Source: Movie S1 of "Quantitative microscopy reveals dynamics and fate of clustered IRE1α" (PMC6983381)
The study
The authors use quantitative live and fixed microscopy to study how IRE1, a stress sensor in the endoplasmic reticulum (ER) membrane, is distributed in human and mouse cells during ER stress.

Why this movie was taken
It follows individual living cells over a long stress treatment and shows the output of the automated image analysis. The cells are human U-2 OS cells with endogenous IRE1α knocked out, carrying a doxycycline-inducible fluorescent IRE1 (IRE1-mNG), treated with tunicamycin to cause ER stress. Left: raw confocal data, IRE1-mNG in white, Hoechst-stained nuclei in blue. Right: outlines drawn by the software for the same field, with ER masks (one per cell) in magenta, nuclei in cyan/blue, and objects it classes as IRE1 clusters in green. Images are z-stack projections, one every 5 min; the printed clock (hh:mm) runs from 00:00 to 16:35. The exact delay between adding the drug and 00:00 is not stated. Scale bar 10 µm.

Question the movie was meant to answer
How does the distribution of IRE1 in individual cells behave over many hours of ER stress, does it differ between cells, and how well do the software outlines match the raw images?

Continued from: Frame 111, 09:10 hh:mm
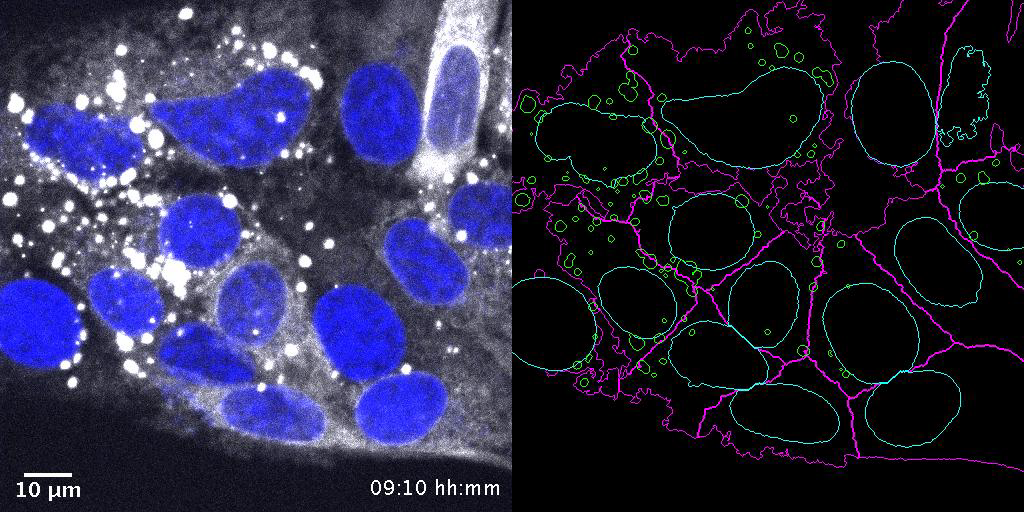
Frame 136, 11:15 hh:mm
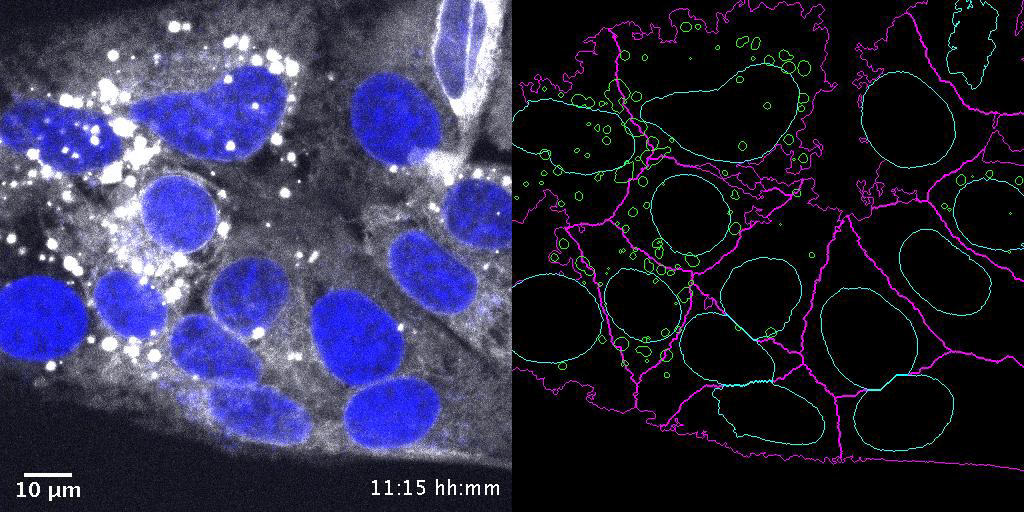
The central oval-nucleus cell now loosens its stubborn cluster patch while its ER brightens. The irregular mass between its nucleus and the left-edge small nucleus is still compact at 09:50, stretches into a band by 10:10, then breaks into smaller bodies. From 10:35 diffuse IRE1-mNG builds beside the nucleus, and by 11:15 it outlines a rounder nuclear envelope. Some clustered IRE1-mNG is probably returning to the ER, but the cell may also be drawing in and thickening. The cell just below did this earlier; its haze now fades, so that compaction was temporary.

Clusters scattered between the lobed and left-edge nuclei thin out, partly through movement. Those beneath the lobed nucleus come to lie over it by 10:10, becoming fewer and larger by 11:15. The bent-nucleus cell still keeps large clusters at its nuclear edge, so persistence remains cell-specific.

The upper bright cell shifts outward and its signal drops well below its early level. Its lower end narrows and its nuclear envelope folds lengthwise by 10:55. The software marks few clusters within the new haze.

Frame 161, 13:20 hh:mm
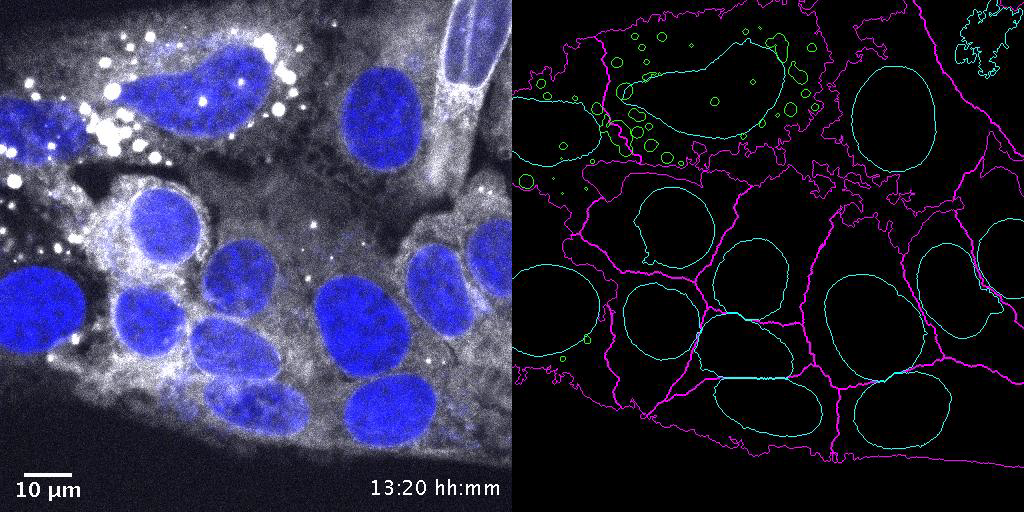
The central oval-nucleus cell now clears its IRE1-mNG clusters almost completely. Its clusters dwindle within an intensifying ER haze through 11:35-11:55, only small remnants remain at 12:20, and the signal looks essentially diffuse by 13:20. Brightening ER as clusters vanish favours IRE1-mNG redispersing over bleaching or degradation alone; in a companion movie of the study, photoconverted clustered IRE1 likewise spreads back through the ER within about 40 minutes. The cell is also compacting, however, with a dark gap opening along its upper border from 12:20, so thickening and new synthesis probably add signal.

The left-edge small-nucleus cell, a late starter, loses the clusters around its nucleus over the same hour, so late onset did not mean late clearance. Its dim large-nucleus neighbour keeps a few. In the lobed-nucleus cell, clusters over the nucleus fade by 13:00-13:20. The bent-nucleus cell still holds large ones as its ER haze brightens, perhaps an early sign of release.

The upper bright cell has dimmed until its visible ER is largely unsaturated, and still no clear clusters show. Its nuclear fold smooths by 12:20 and returns by 13:00. The software follows the clearance, but fuses two lower nuclei in many frames between 12:10 and 13:15.

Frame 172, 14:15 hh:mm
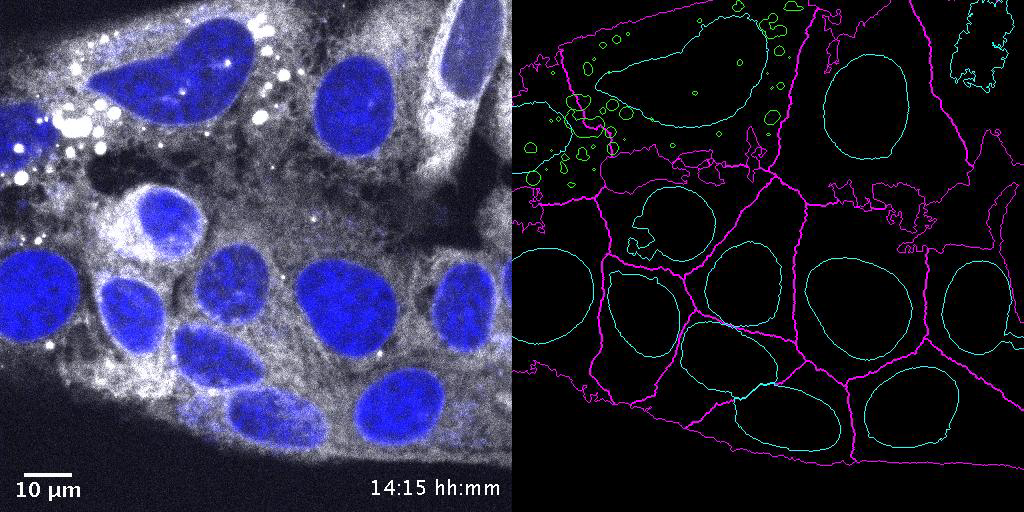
IRE1-mNG is now mostly diffuse across the field, with the bent-nucleus cell and its lobed-nucleus neighbour, now partly beyond the left edge, the clear holdouts. Large clusters persist at the bent nucleus's edge and in the patch between the two cells even as the surrounding ER haze stays bright, so the release I suggested at 13:20 is slow or incomplete. Clusters around the left-edge nucleus thin to a few, partly because cells shift out of view.

The central oval-nucleus cell stays cluster-free but compacts further: by 14:05-14:15 its ER is packed to one side of a smaller, indented nucleus. Cell contraction probably presses on the nucleus, which concentrates the haze without new clustering.

The upper bright cell's lower end narrows and shortens from 13:50 as its nuclear fold smooths. The right-edge pair also withdraws, widening a gap between them, perhaps through weakening adhesion.

The software misses the sparse small puncta above the large oval nucleus, and adds a spur of cytoplasm to the central nucleus's outline.

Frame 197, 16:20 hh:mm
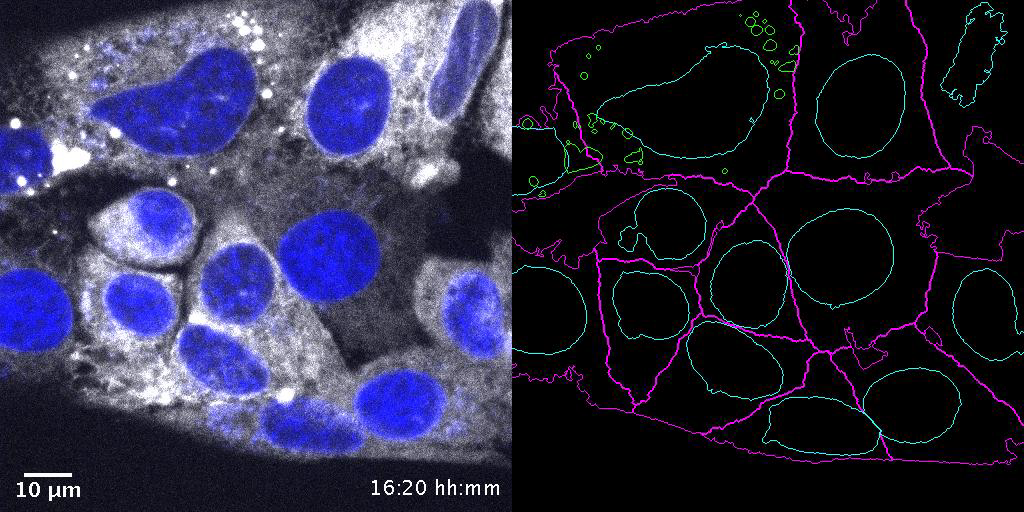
The bent-nucleus cell, the main holdout, is now losing IRE1-mNG clusters too. Bright spots over its nucleus fade by 15:40, leaving at most a faint speck, and those along its edges become sparser, while its ER stays bright, so some IRE1-mNG is probably redispersing. The patch toward the lobed nucleus instead draws into one dense, irregular mass by 16:20: clusters there pack together and perhaps fuse, so clearance remains uneven even within a small area. Hoechst-positive specks are now conspicuous in the bent cell's cytoplasm, perhaps dye collecting in lysosomes, a reminder that dye and light may add to the stress.

Other cells stay mostly diffuse but contract. From 14:55 the central cell and its neighbours acquire sharper, rounder or tapered borders, with dark clefts between them; weakening adhesion or late stress toxicity could contribute. The dim oval-nucleus cell beside the bent-nucleus cell brightens strongly without clustering, probably through ER compaction or new synthesis. The upper bright cell's lower end narrows into a bulb.

Two bright bodies beside the lower tilted nucleus go unmarked by the software; they could be new clusters or compressed ER where cells meet.

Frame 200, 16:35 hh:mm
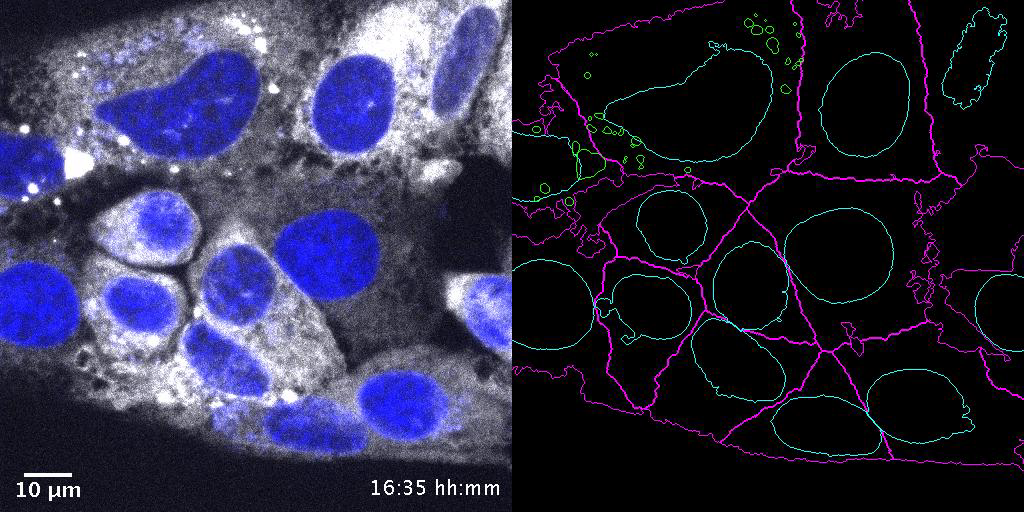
At the lobed nucleus, remaining clustered IRE1-mNG is still compacting: the irregular mass beside this nucleus loses its side arms and becomes one blunt body by 16:35. Clusters probably fuse there, although the advancing nucleus may also be pressing them together. The bent-nucleus cell keeps scattered clusters along its upper edge and toward this mass, so its clearance is unfinished when the movie ends.

The right-edge cell withdraws quickly. Its broad, rounded end shrinks to a bright, angular corner against the nucleus, probably because a contracting rear packs its ER together; brightening here is not clustering. Small dark gaps become clearer along the lower edge of the dim oval-nucleus cell, perhaps vesicles or thinning ER.

Of the two unmarked bodies beside the lower tilted nucleus, one now appears as smaller adjoining spots, so its identity stays open. The software removes the central nucleus's spur but distorts the nucleus below it.

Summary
IRE1 senses misfolded protein in the ER; tunicamycin creates that stress by blocking N-glycosylation. At 00:00, IRE1-mNG is spread through the ER network. Fine clusters appear in the lobed-nucleus cell at 00:50-00:55, then in the bent-nucleus cell and others by 01:40. Two left-edge cells follow at about 03:00 and 04:20, and the right-edge cell over the same hours; the later left-edge cell's nucleus had carried a few passing spots around 01:15.

Within about half an hour in the early responders, many small puncta become fewer, larger bodies while the surrounding haze clears. Diffuse IRE1-mNG probably feeds the clusters, which also seem to fuse as the ER moves. Contact alone does not ensure rapid merging.

Clusters begin to be lost between 07:25 and 09:10, and the central oval-nucleus cell is essentially clear by 13:20. Diffuse ER signal strengthens, so IRE1-mNG is probably redispersing, although synthesis and cell compaction also contribute; a companion movie shows photoconverted clustered IRE1 spreading back through the ER. IRE1-mNG levels also converge: the two brightest cells dim while dim ones brighten. At 16:35 most cells are diffuse, but the bent-nucleus cell and its lobed-nucleus neighbour retain clusters. IRE1 activity itself was not measured.

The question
The movie answers partly. It clearly shows IRE1-mNG going from diffuse (00:00) to clustered (01:40), coarsened (04:50) and mostly diffuse again (16:35). Cells clearly differ: lasting clusters start over a span of more than three hours, clearance is uneven (11:15, 16:35), and the brightest cells never clearly cluster. One field cannot show how common each pattern is, and cells overlap or leave view.

The outlines follow most nuclei and many isolated clusters, with roughly 200 cluster outlines at 01:40 and 07:05 and about 45 at 16:35. They miss clusters between ER masks and in bright haze, join crowded ones, lag at onset, and sometimes split, fuse or distort nuclei (00:00, 01:40, 16:35). ER borders between touching cells are approximate.

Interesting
1. The two brightest cells show no clear clusters, although dimmer ones do. Saturation hides foci early, but the lower one has lost most of its saturation by 04:15, while others are full of clusters, and still shows only a granular network. High IRE1 level may not suffice, or excess protein may alter assembly. Non-clustering need not mean inactivity: in other work nearly half of cells overexpressing IRE1-mNG formed no clusters despite full XBP1 splicing (PMC9217129). Confidence is moderate. Titrate doxycycline, image at lower exposure, and measure XBP1 splicing per cell.

2. The earliest responders, the lobed- and bent-nucleus cells, keep clusters longest, whereas a late starter clears earlier. Clearance may depend on cluster size, material state or unresolved stress rather than time since onset. I am confident of the timing here, but not of its cause. The companion photoconversion movie follows one cell whose clusters last about four hours after conversion and then disperse within about 40 minutes; repeating it in early and late responders, with FRAP and with synthesis or degradation blocked, would test this.

3. Several cells become compact and sharply bordered after 14:55, with bright, diffuse ER, while the cluster-retaining bent-nucleus cell stays spread. Late stress toxicity or weakening adhesion is possible; a link to cluster loss is speculative, and light or Hoechst toxicity could contribute, since Hoechst-positive specks collect in the cytoplasm. Compare unstressed imaged controls, and add death and adhesion reporters.

